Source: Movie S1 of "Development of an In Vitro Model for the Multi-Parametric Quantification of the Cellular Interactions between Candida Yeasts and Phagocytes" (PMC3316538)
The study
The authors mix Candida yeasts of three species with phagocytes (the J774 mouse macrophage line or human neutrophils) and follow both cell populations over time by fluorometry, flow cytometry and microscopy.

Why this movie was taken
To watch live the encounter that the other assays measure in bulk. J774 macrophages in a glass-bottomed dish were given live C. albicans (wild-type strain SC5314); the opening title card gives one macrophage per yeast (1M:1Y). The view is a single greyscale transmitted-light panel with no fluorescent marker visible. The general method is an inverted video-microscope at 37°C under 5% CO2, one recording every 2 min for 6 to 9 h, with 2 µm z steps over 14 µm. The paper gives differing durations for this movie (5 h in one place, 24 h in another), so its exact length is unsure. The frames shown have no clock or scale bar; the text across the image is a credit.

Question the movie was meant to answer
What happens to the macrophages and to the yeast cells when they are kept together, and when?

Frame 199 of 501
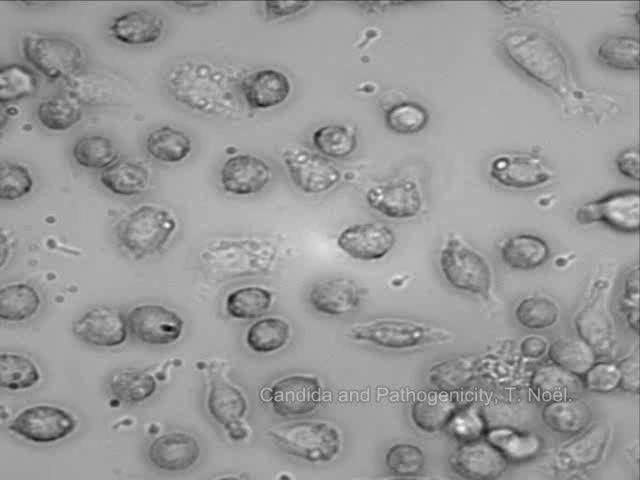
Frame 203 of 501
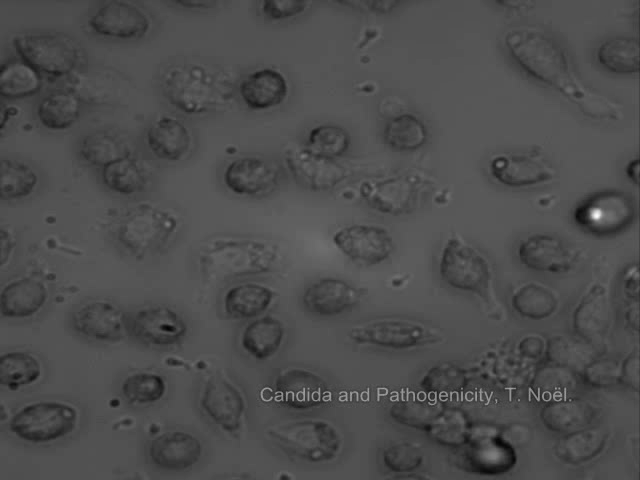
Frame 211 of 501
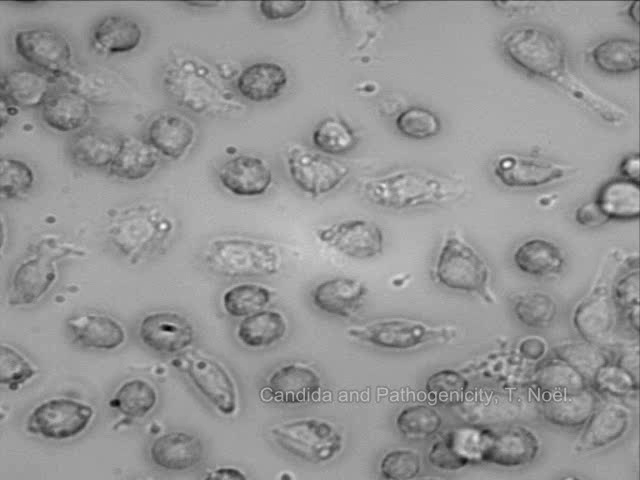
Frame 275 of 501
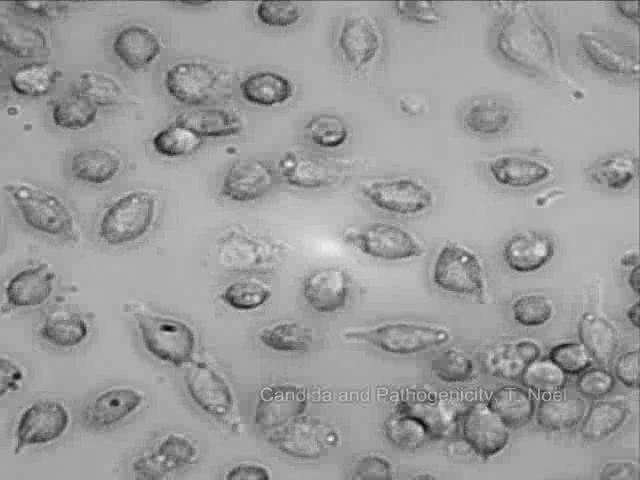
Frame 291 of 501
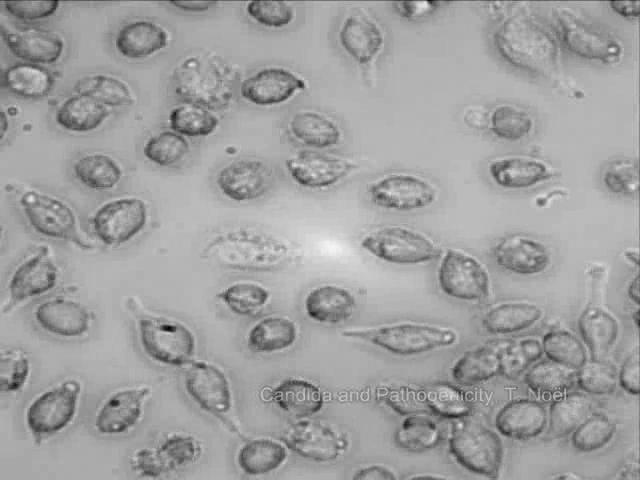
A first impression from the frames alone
A free germ tube barely lengthens while a rod associated with a macrophage grows long. Seen: the uncaptured curved tube changes little over about 271-314, while the process on the spindle-shaped macrophage becomes a long rod over a broadly similar period (275-371). This is unexpected if the phagosome restrains growth. Inference: internal cues may favour extension, contact with macrophages or their products may slow the free tube, or the two yeasts may simply have germinated at different times. The rod may also be uncovered by host movement instead of growing. Only one clear pair is compared.

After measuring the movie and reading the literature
Free Candida tube grows, just slower than rod
A free Candida germ tube, said to barely lengthen beside macrophages, in fact grew steadily until a macrophage engulfed it; one filament growing out of a macrophage extended faster, but this single comparison cannot show that the macrophage was the cause.

No test of cause was possible here: the dish has no yeast-only control or wall stain, and a second macrophage-associated filament could not be measured. What can be checked is the observation, and half of it fails.

After the title the file contains only 113 distinct images, each held for three or four frames. The reader's window of frames 271-314 is therefore only 11 sampling intervals, which helps to make growth look negligible. Measured along its arc, the free tube lengthens from germination at about frame 182-201 to 39.7 px at frame 328, at 0.81 px per interval, with the same slope inside the reader's window. All three free tubes that could be segmented grew (0.81, 0.70, 0.63), although one may slow after frame 225. At frames 328-340 a macrophage engulfs the first tube, so it is not free for the rest of the comparison.

The rod is a genuine hypha: when its host collapses it persists as a smooth filament of about 115-130 px. Distance from its tip to the bright body at the opposite cell pole rises from 82 to 160 px between frames 240 and 369, or 2.35 px per interval, so simple sliding of the host cannot explain it all. These are single hand readings. A two- to threefold contrast remains, for one rod against three tubes. The rod's base is inferred, two yeasts seem to have entered that host, and the rod was already long when the free tube was young. On a second host, exposed prong length rises and falls with host movement, a warning that exposure is not growth.

The causal readings cannot be separated. The free tube, tentatively traced after its own capture, shows no acceleration (51 then 42 px against 55-57 px extrapolated), which weakly opposes promotion by the macrophage, but the two readings disagree with each other. The other two movies show species without true hyphae.

The source paper states that hyphae form inside macrophages and break out after 2-3 h, and Figure 6 shows this; the visible figures hold bulk values and no filament rates. Figure S6 rendered blank. The premise that phagosomes should restrain growth has been tested with larger samples: one study found hyphae of strain CAI4 growing as efficiently inside as outside macrophages, with some impairment in primary cells; another found internalised hyphae slower.

I conclude that the free tubes grow, and that long hyphae leaving macrophages are well known. The leftover contrast is most economically explained by differences between individual filaments; faster growth inside the macrophage is possible but unlikely.

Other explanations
1. Macrophage interior promotes extension: about 6%. For: one rod at 2.35 versus three free tubes at 0.63-0.81 px/interval. Against: n = 1; tube A after its own capture shows no speeding up (tentative trace 51 px at frame 399 and 42 px at 407, versus 55-57 px extrapolated; identity uncertain); published larger samples find equal or slower growth inside.
2. Macrophage products or contact slow the free tubes: about 5%. For: all three are slower than the rod. Against: tube A does not slow as macrophages approach. No yeast-only filament rate; Figure S4 plots OD against dye signal only.
3. Rod mainly uncovered or pulled out by host movement: about 14% as the main cause. For: host-edge movement does expose filament, the spindle has a left-hand process before the rod is clear, and in a second host exposed prong length goes up and down with host movement. Against: tip-to-pole distance, which host translation does not change, rises from 82 to 160 px.
4. Focus or compression artefact: about 5%. For: brightness and focus jumps, blocky codec, tube ends cut at block edges. Against: sustained upward trend of tube A over 37 images.

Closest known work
Nearest: PMC4324242 (mBio 2014; passages opened): hyphal extension of extracellular and phagocytosed C. albicans over 80 min with RAW264.7, J774.1 and primary macrophages, 15-20 hyphae per condition. CAI4 hyphae grew as efficiently inside the phagosome as outside; in primary thiomacs growth inside was impaired to some extent. Same question, far larger sample. Left over here: only one rod that is faster than three free tubes, unexplained and uncontrolled; not enough to call new.
PMC8053999 (PNAS 2021; passages opened): SC5314 with human monocyte-derived macrophages; internalised hyphae grew more slowly than non-engulfed ones, folded ones slowest. Opposite direction to the rod.
PMC11482207 (2024; passages opened): many internalised apices stop elongating and swell; swelling never seen outside.
PMC3305454 (PLoS Pathog 2012; passages opened): J774.1 live movies of uptake, intracellular hyphal growth and macrophage killing; germ tubes are engulfed in any orientation, which matches the fate of tube A.
PMC6134096 (2018; one passage opened): hyphal growth in vitro also occurs at pH 4.5-5.0.
PMC3430864 (search abstract only): partial engulfment of hyphae without macrophage lysis.

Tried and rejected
First automatic thresholds lost the tube beyond the bright halo beside the yeast and gave a false flat length of about 7 px; rejected because the tube was plainly visible; replaced by a gap-closing mask.
Tube C, frames 200-300: slope 0.45 (0.21-0.64), with roughly flat readings of 16.5-18 px over 233-259, then segmentation failure; so C may slow after frame 225, which goes against a constant free rate for all three.
A small dark body with a faint tail near (73,289) did not change over frames 139-213; not counted as a tube, but it could be a non-growing one.
Second host (upper right pair): prongs re-examined every second image; bases hidden, exposed length not monotonic, no rate taken.
Tube A after engulfment: tentative only, texture obscures it; readings 51 then 42 px, inconsistent with each other.
Absolute units rejected: no scale bar or clock.

